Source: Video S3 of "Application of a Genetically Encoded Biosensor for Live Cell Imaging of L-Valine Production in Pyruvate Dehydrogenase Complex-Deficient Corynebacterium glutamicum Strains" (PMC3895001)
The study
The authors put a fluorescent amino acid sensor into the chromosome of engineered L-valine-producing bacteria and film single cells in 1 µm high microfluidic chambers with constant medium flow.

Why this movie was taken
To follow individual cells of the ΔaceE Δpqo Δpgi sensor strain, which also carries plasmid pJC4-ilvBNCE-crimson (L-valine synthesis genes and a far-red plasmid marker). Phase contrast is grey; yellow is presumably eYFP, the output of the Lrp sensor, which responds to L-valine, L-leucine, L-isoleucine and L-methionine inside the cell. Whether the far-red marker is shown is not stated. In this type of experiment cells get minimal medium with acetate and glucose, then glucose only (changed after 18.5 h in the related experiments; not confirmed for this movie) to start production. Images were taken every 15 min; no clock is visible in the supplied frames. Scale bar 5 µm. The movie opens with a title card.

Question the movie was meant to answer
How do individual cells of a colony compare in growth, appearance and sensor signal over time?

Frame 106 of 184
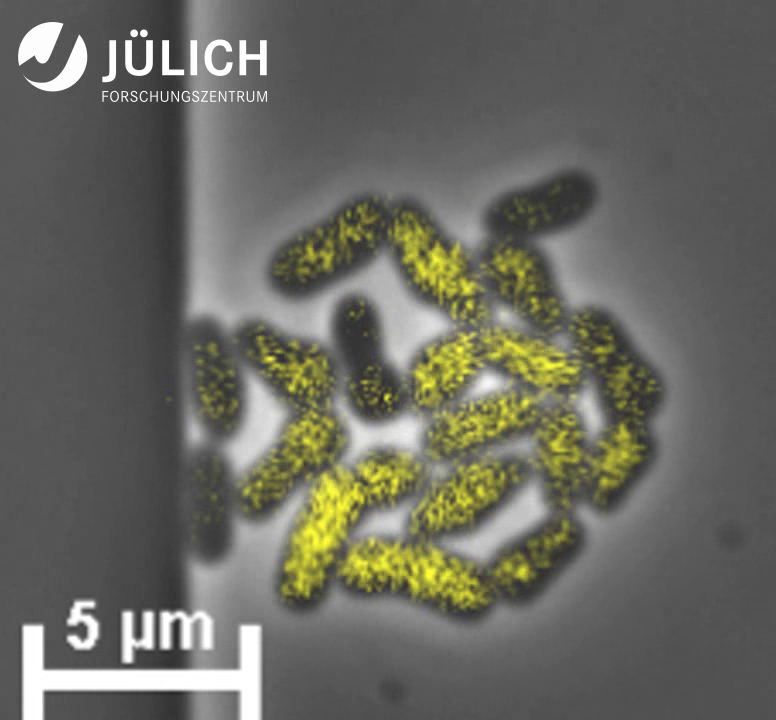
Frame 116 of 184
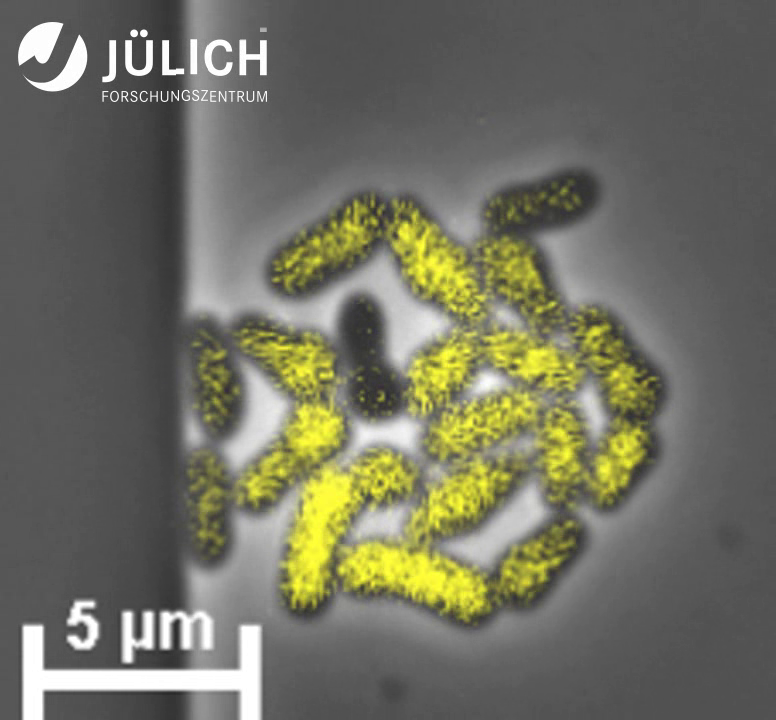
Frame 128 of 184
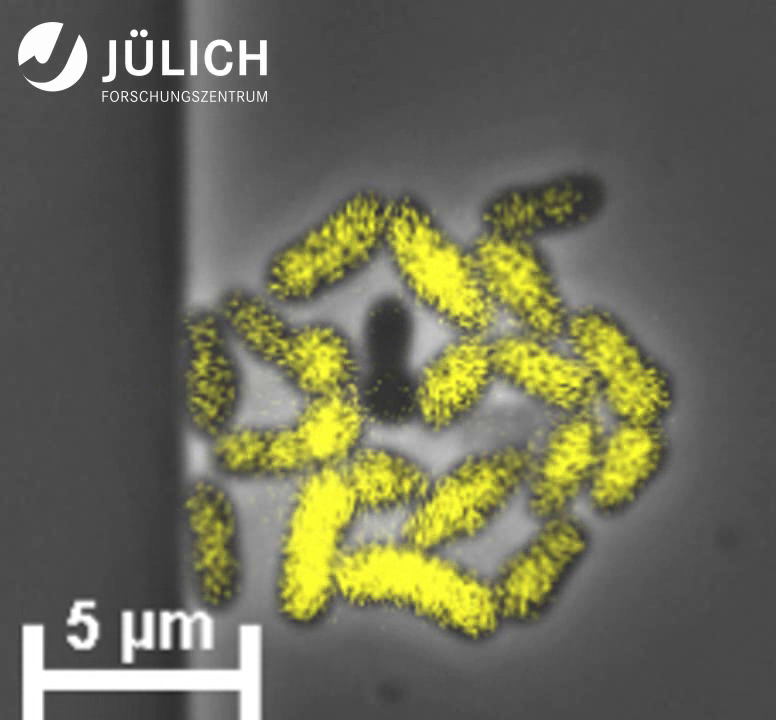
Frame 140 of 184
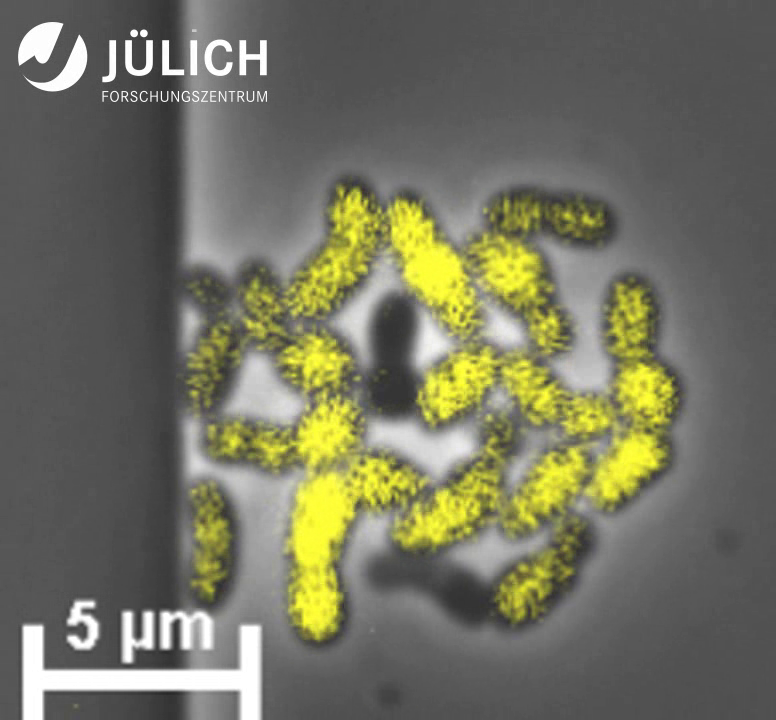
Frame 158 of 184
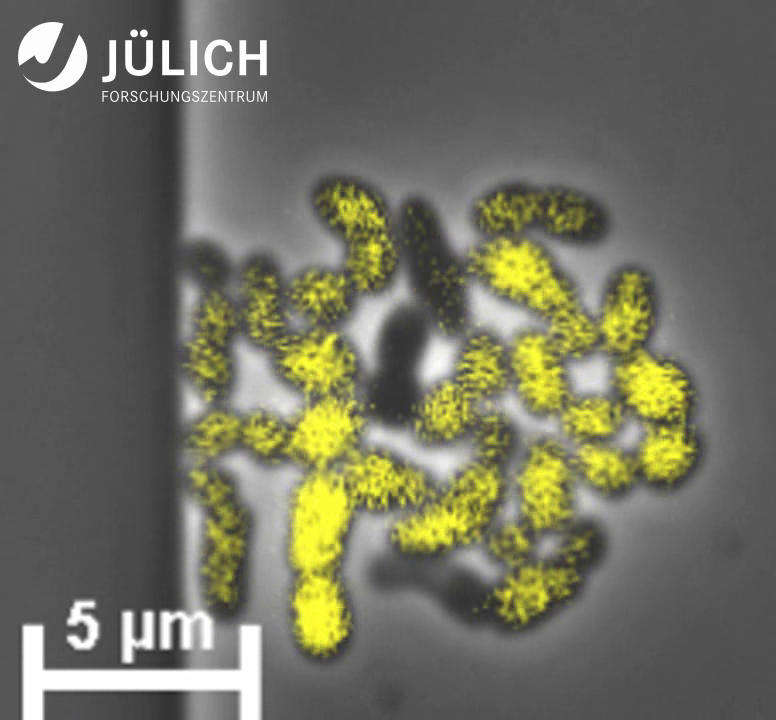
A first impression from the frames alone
A pause in division, then a clustered wave of divisions without biomass gain. Frames: between about 106 and 116, about twenty rods show no clear new separation and almost no area gain. From about 126-128 onward more than ten rods kink and part within roughly 4 h (assuming 15 min per image and two frames per image), leaving many short, near-coccoid cells while total area stays nearly flat. Simple exhaustion would predict divisions that tail off, not a gap followed by a wave. Inference: slow septum completion may share a timescale across cells. Alternatively, a late signal may release stalled septa, such as stress, valine accumulation, a medium change or nutrients from the lysed cell. The wave follows the lysis at about 116-121, but it includes cells far from the lysed cell and the chamber is perfused, so cross-feeding is only a weak possibility. Known: mycomembrane and wall synthesis need acetyl-CoA, so completing septa during starvation needs an explanation.

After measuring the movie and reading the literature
One colony divides late, after growth nearly stops
After a food change, one small colony of valine-making bacteria slowed its growth, had no division for just over two hours, and then 15 of its 20 remaining cells divided within about three and a half hours while the colony gained little area.

Two limits come first. This is one colony, and the pattern was not found in either scorable companion movie (0 of 2). The cause cannot be tested, because no septum, DNA or nutrient signal was recorded.

A colony of valine-producing C. glutamicum was filmed through a change from acetate plus glucose to glucose alone. The first reader saw a pause in division and then a wave of divisions without added mass.

The wave is real. Blue-channel views, which show the phase image beneath the yellow, reveal the pair by the wall kinking apart at frames 126-128, then upper-right, central and lower cells up to frame 158. Images are simply doubled; nothing is spliced. Fig 4A is the authors' lineage tree of this same colony and its times agree with the movie. It has five divisions at 375-525 min, none until 659, and 17 by 869. Of 20 cells remaining, 15 divide in that interval.

Mass behaves differently. Colony area rose about 42% between 270 and 615 min, then only 5-8% during the wave, while number rose about 80%. Growth had therefore slowed, not stopped, before the gap, and the last divisions lag it. The clustering exceeds a steady division rate (p=0.04 to <0.001 across null models), but the gap alone does not (p=0.09-0.16).

The best reading is delayed reductive division. Cells present at the switch that were born earlier divide earlier (14 cells, rho=0.66), as expected if those further through the cycle finish first. My first analysis found no link to birth time, but it had excluded early dividers. One published trace in a related mutant lengthens, divides about 4.5 h after the switch and never again. Whether replication, septum building or final separation is slow is untested. Lysis of one neighbour is a poor trigger in a perfused chamber.

Contrary evidence is substantial. In Video S2, the same background, cells keep growing and shrink later without gap or wave; Video S1 shows neither. Arrested colonies in Figs S1A and S2B stay near 8-11 cells, although with complex nutrients.

The authors plotted these divisions but did not discuss them. E. coli dividing after growth stops is the nearest known case, with mycobacteria septating and then separating into small cells, and C. glutamicum is known to be shorter in stationary phase. What remains new is the comparison of area with number, and a lagged grouping, in a single colony: a modest new case of a known behaviour.

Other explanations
1. Slow growth with ordinary size control: explains few divisions up to 615 min, when area still rises 42%. Against: area gains only 5-8% during the wave and cells end smallest. About 15% as the whole account.
2. Septa complete before frame 116 and only separation or kinking late: no cleft is evident in most cells beforehand, but phase contrast cannot show septa. Not excluded; about 30%, overlapping the best explanation as its mechanism.
3. Chance grouping: gap p=0.09-0.16; wave p=0.04 to <0.001. About 15% for the sharpness.
4. Release by lysis (frame 118): one event, perfused chamber; first divisions near the wall about 75 min later. About 3%; no second case to test.
5. Unlogged medium change, stress or valine threshold: nothing in the legends or the passages of Methods read supports it; not testable here. About 7%.
6. Imaging artefact: excluded by frame differences, blue channel and the authors' independent tree.

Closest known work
Nearest: PMC13639054 (opened at passages). E. coli in microfluidics stops growing on carbon loss, then 38% of cells divide reductively within 10 h, mostly early, predicted by size. Same: division after growth stops, cells further in cycle divide. Differs: immediate arrest, no lag.
PMC4909757 (opened at passages): M. smegmatis under mild starvation is septated and multi-nucleoid by 6 h and separates into small cells by 24 h. Differs: fixed samples, saline, no lineages.
PMC3917458 (opened at passages): C. glutamicum 2.58 um in log phase, 1.66 um in stationary phase; no division timing.
PMC10163005 (opened at passages): model in which downshift favours division over growth; predicts immediate shortening of the interval, unlike here.
PMC5005932 and PMC5461407 (abstracts only): Rel in mycobacterial resting cells; C. glutamicum at least diploid.
PMC3895001 (source, opened): plots the times without comment.
Left as new: only the area-against-number comparison and the lag and grouping, in one C. glutamicum colony.

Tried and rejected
Independence of division time from birth time was a selection effect; with early dividers included it reverses, so it is withdrawn. The pause as a separate phenomenon fails its chance test. Automatic counts in the main movie broke up on the yellow overlay and were replaced by the authors' tree plus eye checks; a fixed area threshold failed on dim frames and was replaced; frame 134 is out of focus. Video S2 objects rose without a gap from 54 (frame 114) to 320 (frame 146) while mean area per object fell from about 283 to 180-210 px, with a background step at frame 166; S1 growth slowed then resumed, no wave. S5 too pixelated. S4 viewed as stills only: about 5 arrested delta-aceE cells, others regrow. Cross-feeding from lysis is unsupported.

